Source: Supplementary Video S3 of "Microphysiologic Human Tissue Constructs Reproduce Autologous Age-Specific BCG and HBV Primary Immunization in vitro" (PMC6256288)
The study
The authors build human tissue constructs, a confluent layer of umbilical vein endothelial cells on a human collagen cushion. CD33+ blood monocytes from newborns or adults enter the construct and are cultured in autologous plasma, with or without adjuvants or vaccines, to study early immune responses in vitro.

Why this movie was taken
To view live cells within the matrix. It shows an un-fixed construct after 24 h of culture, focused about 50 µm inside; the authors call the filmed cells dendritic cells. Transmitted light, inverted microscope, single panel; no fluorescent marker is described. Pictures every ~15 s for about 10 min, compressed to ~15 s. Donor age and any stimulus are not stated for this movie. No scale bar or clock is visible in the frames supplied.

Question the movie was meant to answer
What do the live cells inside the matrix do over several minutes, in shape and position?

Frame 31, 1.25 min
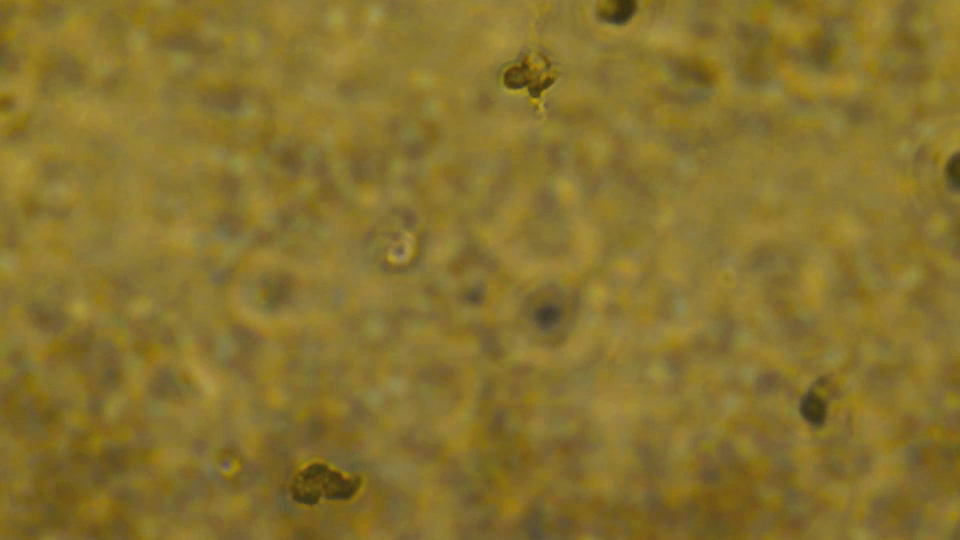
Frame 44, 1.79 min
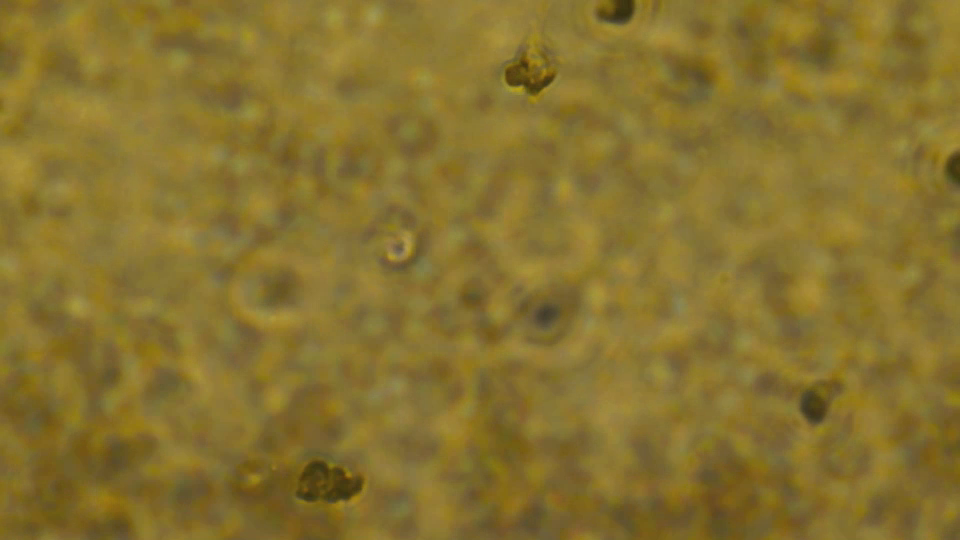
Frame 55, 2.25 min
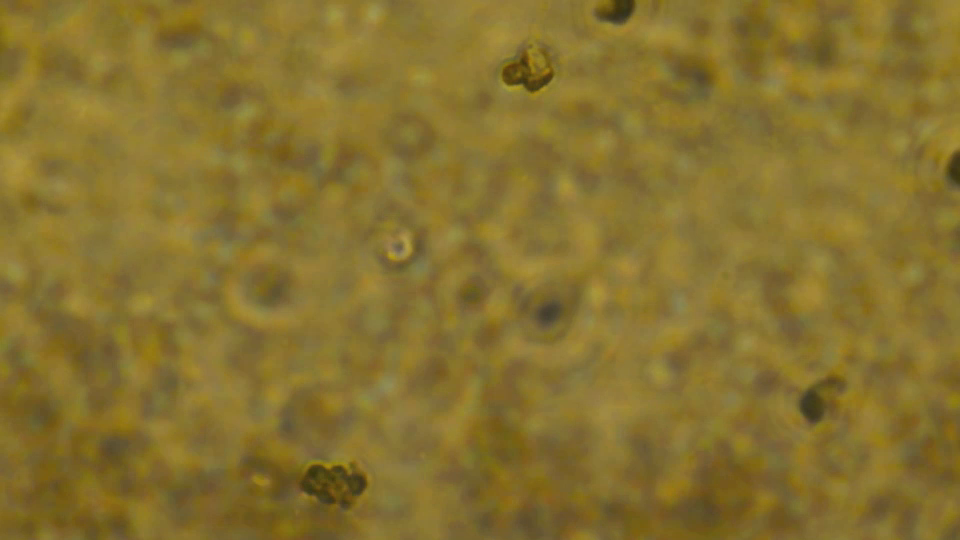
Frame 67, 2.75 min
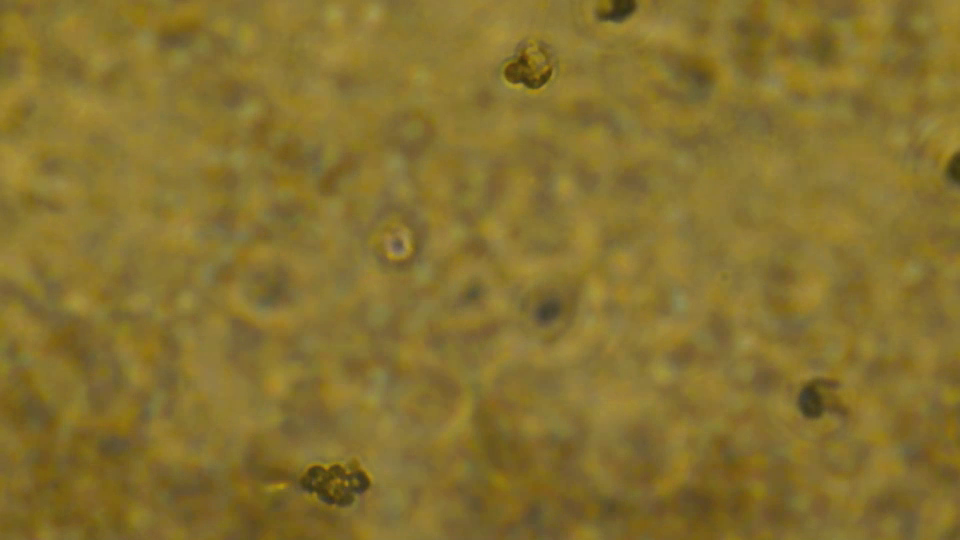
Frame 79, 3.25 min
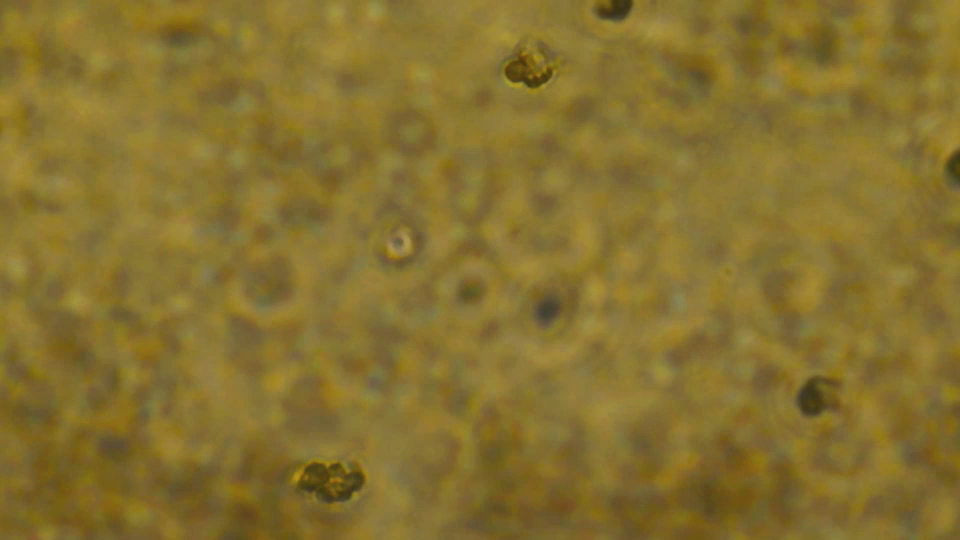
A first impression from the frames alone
A small detached-looking body crosses almost one cell length to the elongated cell, stretches into a thread and disappears against it. Seen: a ringed body lies still for over a minute, turns bright and granular, moves toward the cell, becomes a thread pointing at it at 2.75-2.83 min, touches it by about 3.1-3.25 min and is lost as a separate object by about 3.75 min. The near end of the cell draws back in the same direction over part of this period, so body and cell end move the same way. Inference: this fits a tethered object, or the cell's own beaded tail or retraction fibre, being reeled in by contraction. It could instead be capture of debris or the arrival of a small motile cell. Pulling in prey by a thin process is known in macrophages, but uptake is not shown here. This is the only large, directed displacement in the movie.

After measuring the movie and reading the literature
Small body beside immune cell reaches it, vanishes
In one event in one movie, a small bright body beside an immune cell changes shape, crosses to the cell in about two minutes and merges with its outline; it may be the blurred tip of the cell's own retracting arm, but captured debris or a small crawling cell cannot be excluded.

Monocytes that enter this collagen construct become dendritic cells, and the movie was taken to show them putting out processes. The first reader picked out a small ringed body that seems to be reeled in by an elongated, granular cell.

The event is real, and single. The file holds 41 distinct pictures, one every 15 s. The body lies still for five intervals, becomes bright and granular, and covers about 70 px, nearly a cell length, in two minutes. It ends as a thread that meets the cell at 3.0-3.25 min and is not separate by 3.75 min. Of 120 tracked bright spots, it alone travels more than 40 px. The field drifts about 1 px sideways. A focus change may explain part of the change in look.

Two details of the first reading fail. The near cell edge moves only about 8 px, early on, and is still for most of the approach, so contraction of the cell body is not pulling the object. And no thread is visible until the last 15-30 s; halfway, the streak lies across the path.

What is it? The test that would decide, continuity in depth with a membrane dye, cannot be run. The nearest substitute went against the leading reading: beside the upper cell, patches that look detached by eye still show detail in the gap, whereas the elongated cell's gap shows almost none. That upper gap is shorter and near the cell's halo, so the test is imperfect. In favour, the upper cell's knob-tipped process, one of one followed, withdraws at similar speed, and the final thread is continuous with the cell rim. I therefore hold the cell's own withdrawn process as the leading reading at only about 40%. A small crawling cell (25%), capture of a separate particle (20%) and a depth or focus effect (15%) remain. A hump appears on the far side at 4.25 min, but no track links it to the body.

Video 2 shows no such event: none of 148 stricter tracks, and 4 loose hits of 961 that were background texture. The tracker recovers the known event at half scale in 4 of 4 runs but at a third in 1 of 4, so this absence is weak.

The source paper mentions projecting dendrites only. Rapid resorption of monocyte protrusions in collagen is published, as are filopodia retracting within two minutes and inward transport along macrophage pseudopods. One unlabelled event adds an instance, not a new behaviour.

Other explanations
1. Small motile cell, or part of a cell at another depth, crawling to the cell and under or round it: about 25%. For: amoeboid shape changes, episodic speed, the turn at f61, a speck ahead at f43-49, no tether, and a hump on the far side 30-45 s after loss. Against: much smaller than the monocytes; the hump may be a bleb or veil; no track through f91-97 and no clean colour match.
2. Separate debris, platelet or apoptotic fragment caught by an unseen thin process and drawn in: about 20%. For: isolated round ring, directed travel, loss at the cell. Against: shape changes too much for a passive particle; no tether detected; uptake not seen.
3. Passing at another depth, or focus change giving apparent approach: about 15%. For: focus or tilt change from about f31-37, no z-stack. Against: neighbours do not move sideways; a thread joins the rim at f73-79.
4. Reeling-in by contraction of the whole cell: not supported; the edge is still while the body moves.

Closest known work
Nearest: PMC4848558 (opened): human blood monocytes in collagen rapidly protrude, reorient and resorb curved protrusions, and use lobular motion in dense gel. Same: primary monocytes in collagen with fast resorbed protrusions. Differs: labelled 3D imaging; no separate-looking body in the passages read. Left as new: only this one unlabelled example, with an unexplained ring stage.
PMC12402336 (opened): macrophage dendrite-like pseudopods with enlarged tips carry bacteria to the cell body; filopodia described as retracting rapidly and pulling bacteria in. Same: knobbed processes, inward movement. Differs: identified bacteria, infection; its dendritic cells formed shorter, less branched pseudopods.
PMC3791455 (opened): macrophage filopodia typically retract in under 2 min; cites earlier work on pulling targets in but did not see it for surface-bound bacteria. Same time scale; different cell, surface and target.
PMC4490561 (opened): beaded protrusions of dying monocytes shed 1-4 µm bodies. Bead-like look only; here the body goes towards a cell that stays active.
PMC6750930 (abstract only): macrophage protrusions leave about 30 nm particles; far too small.

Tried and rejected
Field drift as cause: rejected (the match on the dark central object scored 0.44-0.65 and was ignored). Coupled body and edge speed: rejected. In-focus tether before f73: not found, although the measure detects the upper cell's stalk and the gap beside its detached-looking patches. Ring radius as focus gauge: fit failed once the ring faded (f25 on) and on the static central ring. Automatic tip tracing of the upper process: unreliable, replaced by a line profile. Hump as the same body re-emerging: no clean colour match, no continuous track. First tracker run on Video 2 (0 hits) used too small a step limit for the expected speed; repeated with a larger limit and a control, 4 loose hits inspected.

